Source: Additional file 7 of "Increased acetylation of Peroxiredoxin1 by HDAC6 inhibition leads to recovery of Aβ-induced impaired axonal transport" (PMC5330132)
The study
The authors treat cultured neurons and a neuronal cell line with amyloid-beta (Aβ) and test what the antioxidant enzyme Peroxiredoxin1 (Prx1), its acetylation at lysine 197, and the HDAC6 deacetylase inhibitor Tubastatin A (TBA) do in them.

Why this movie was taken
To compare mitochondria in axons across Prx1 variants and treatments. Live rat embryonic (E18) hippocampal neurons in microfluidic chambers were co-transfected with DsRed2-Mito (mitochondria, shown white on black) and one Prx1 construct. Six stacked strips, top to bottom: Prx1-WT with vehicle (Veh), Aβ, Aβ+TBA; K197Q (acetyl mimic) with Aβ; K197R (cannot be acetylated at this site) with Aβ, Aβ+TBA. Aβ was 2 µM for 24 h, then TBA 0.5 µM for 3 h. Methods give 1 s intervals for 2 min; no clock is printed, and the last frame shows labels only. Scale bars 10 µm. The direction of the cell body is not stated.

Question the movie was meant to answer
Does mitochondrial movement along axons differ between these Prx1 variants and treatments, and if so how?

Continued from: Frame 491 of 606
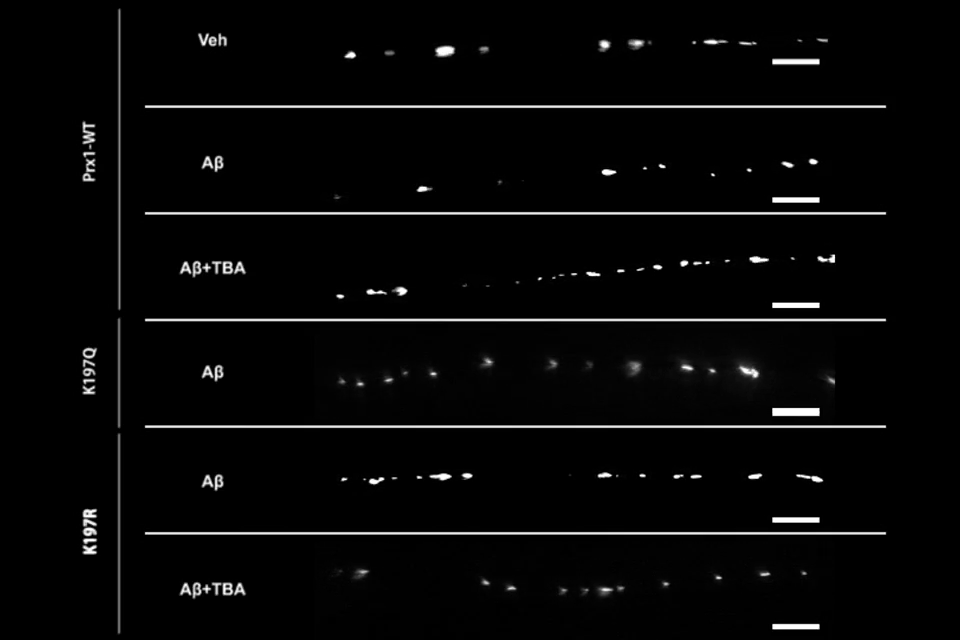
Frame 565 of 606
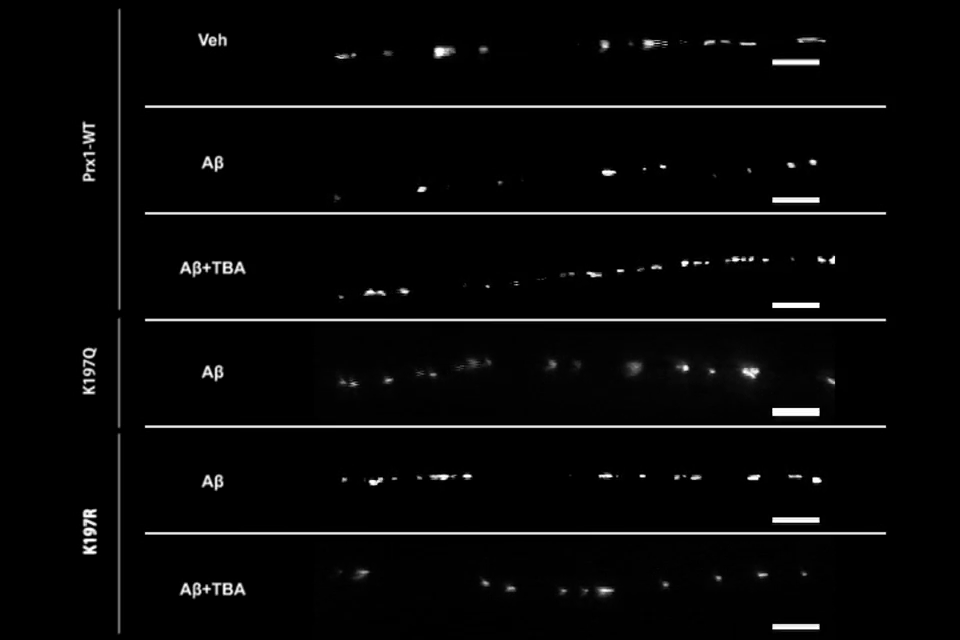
Motors again work mainly in the K197Q+Aβ and vehicle axons. In K197Q, small mitochondria follow one another: the leader moves on about 6 µm beyond its docked neighbour, with a brief step back on the way, while the second body comes up behind it toward that neighbour. Use of one route in succession suggests the same track, though which motor is engaged remains unknown. From the other side, the mitochondrion that had stopped at its neighbour goes on about 3-4 µm, so the two approach each other.

In vehicle, a small mitochondrion leaves its cluster and moves about 10 µm, at around 0.7 µm/s, to near a docked neighbour.

In Prx1-WT with Aβ+TBA, a small mitochondrion leaves a docked group and runs about 8 µm in 7 s along a row of faint docked ones. These brighten in turn as it overlaps them, which looks like one body breaking into points but is better explained by a single passing organelle and blending of successive images.

In K197R+Aβ the mitochondrion leaving the end body opens a gap of several micrometres, and with TBA the traveller reaches its docked neighbour and stops. In Prx1-WT with Aβ, a faint mitochondrion separates from a docked one and drifts about 4-5 µm, slowing as it dims.

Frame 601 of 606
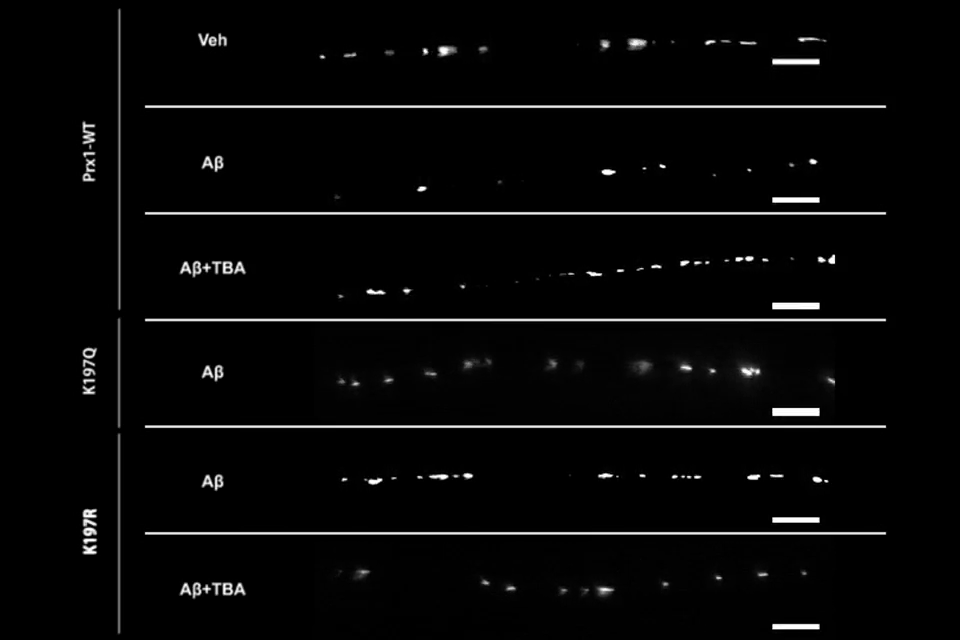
Mitochondrial traffic eases to short moves over these last 7 s or so. In vehicle, one mitochondrion leaves its partner near one end of the strip, a small one pulls about 4 µm off a large docked body the same way, and the recent traveller passes its docked neighbour by about 4 µm. In K197Q+Aβ, the follower stops at the docked neighbour and the axon goes quiet, as if the motor had released or the organelle had docked.

K197R+Aβ is not still: a mitochondrion shifts about 4 µm toward its neighbour. With TBA that axon stays docked, as does Prx1-WT with Aβ, where the separated faint one dims away. In Prx1-WT with Aβ+TBA, brightness shifts from one faint docked body to the next along the row, probably as a small mitochondrion passes.

Over the whole movie, vehicle and K197Q+Aβ axons carried the most traffic and the longest runs. Prx1-WT+Aβ had only two or three small, mostly slow travellers, and the TBA axons mainly stop-and-go moves, although one mitochondrion in K197R with Aβ+TBA added up to about 30 µm. This fits acetylated Prx1 protecting transport, but the run of about 32 µm in K197R+Aβ and the single axons keep that provisional.

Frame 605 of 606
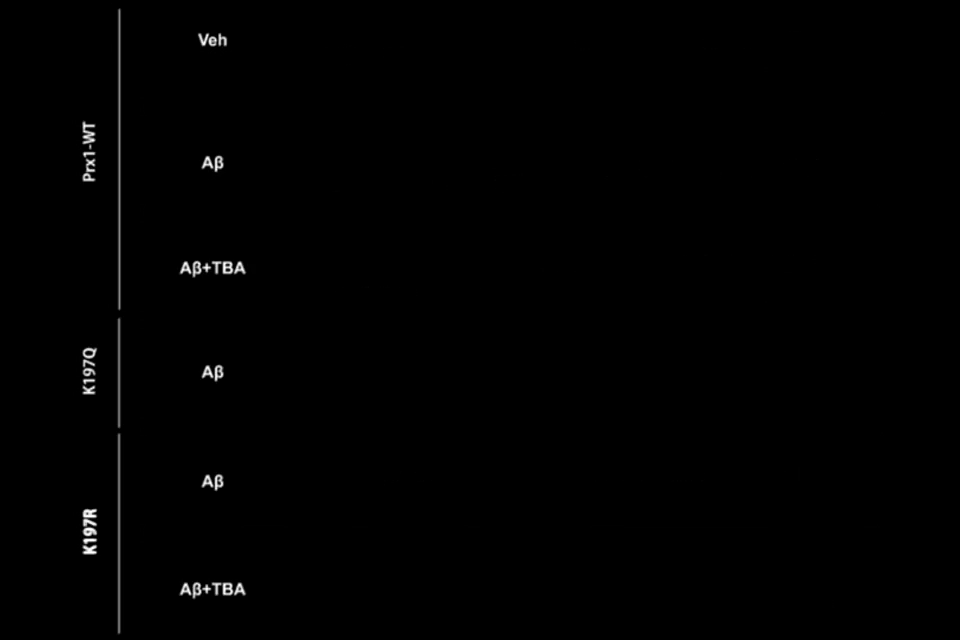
The neurons give no further evidence here: the DsRed2-Mito signal disappears from all six axons at once, along with the scale bars, so the recording has ended and the mitochondria have not lost their label or depolarised. The last observable state therefore remains the one in the previous note, with most mitochondria docked and only short moves under way.

What the movie leaves open is mechanism. Fewer runs under Aβ could mean that motors detach, that Miro releases them in response to calcium, or that mitochondria are anchored more firmly, and a matrix label cannot tell these apart. Nor does the movie report peroxide, calcium or Prx1 acetylation, so the link from lysine 197 to transport is inferred from the constructs. Testing it would need kymographs from many axons of known polarity, alongside peroxide and calcium sensors.

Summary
Axons move mitochondria along microtubules with kinesin and dynein and keep others docked where ATP and calcium buffering are needed. DsRed2-Mito shows both states in all six axons: most mitochondria stay docked while a few run, mostly at about 0.5-1.3 µm/s. A new image appears once per five frames, 121 in all, matching 1 s steps over 2 min.

Vehicle and K197Q+Aβ axons carried traffic in both directions from the first 15 s. In vehicle, one mitochondrion travelled more than 55 µm at about 0.9 µm/s, past several docked ones (about 6-68 s). In K197Q, a bright one covered about 44 µm in stages before leaving view near 66 s, another went about 48 µm the same way (30-108 s), and faint ones went the other way.

In Prx1-WT with Aβ, one small mitochondrion covered about 20 µm over 42 s (19-61 s), under half the vehicle traveller's net pace of about 0.9 µm/s counting pauses. A second moved about 10 µm the opposite way by 63 s and a faint one, perhaps the same, about 10 µm more by 86 s. Adding TBA gave stop-and-go moves of 5-10 µm. K197R+Aβ was quiet except for short moves and one run of about 32 µm (38-62 s, 1.3 µm/s). In K197R with Aβ+TBA a single mitochondrion travelled about 30 µm in four legs with long rests; the rest stayed docked. Traffic eased in the last 7 s.

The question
Partly. Mitochondrial movement differs between these axons. Vehicle and K197Q+Aβ each have about five or more mitochondria travelling over 10 µm; the other four axons have only one or two each. Prx1-WT+Aβ is reduced rather than stopped. That fits Aβ suppressing transport and the acetyl mimic preserving it. In the companion movie from the same paper, a vehicle axon carries a run of about 70 µm and an Aβ axon shows nothing beyond a few micrometres. Rescue by TBA is not clear here: both TBA axons show mainly stop-and-go moves. In earlier work on the same kind of culture, a higher TBA dose (5 µM) restored mitochondrial motility under Aβ, linked there to tubulin acetylation (PMC3425572), so a TBA effect need not act through Prx1. K197R+Aβ made a long run, so this mutation does not abolish transport. With one axon per condition, defocus and unknown polarity, the movie illustrates a difference but cannot establish its cause.

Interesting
1. Moving mitochondria repeatedly pass docked ones. In vehicle, K197R+Aβ and K197R with Aβ+TBA, travellers keep nearly the same speed before and after the overlap, and the docked body keeps its place. Docked organelles therefore do not block the track. Identities blur for a second or two at each overlap, so photoactivating single mitochondria would confirm it.

2. In K197Q, a traveller's pauses mostly fall at docked mitochondria. The bodies seemingly left behind were there before it arrived, so fission is not needed to explain them. Perhaps these sites are presynapses, where local calcium or anchors such as syntaphilin slow passing organelles. Imaging with a synaptic marker, and after removing syntaphilin, would test it.

3. Both K197R axons combine one long-distance traveller with otherwise docked neighbours, and the one in K197R+Aβ ran at full speed. Motors there may remain competent once engaged, with loss acting mainly on release from docking. This is a guess from two organelles. Kymographs from many axons, comparing run speed with how often runs start, would test it.

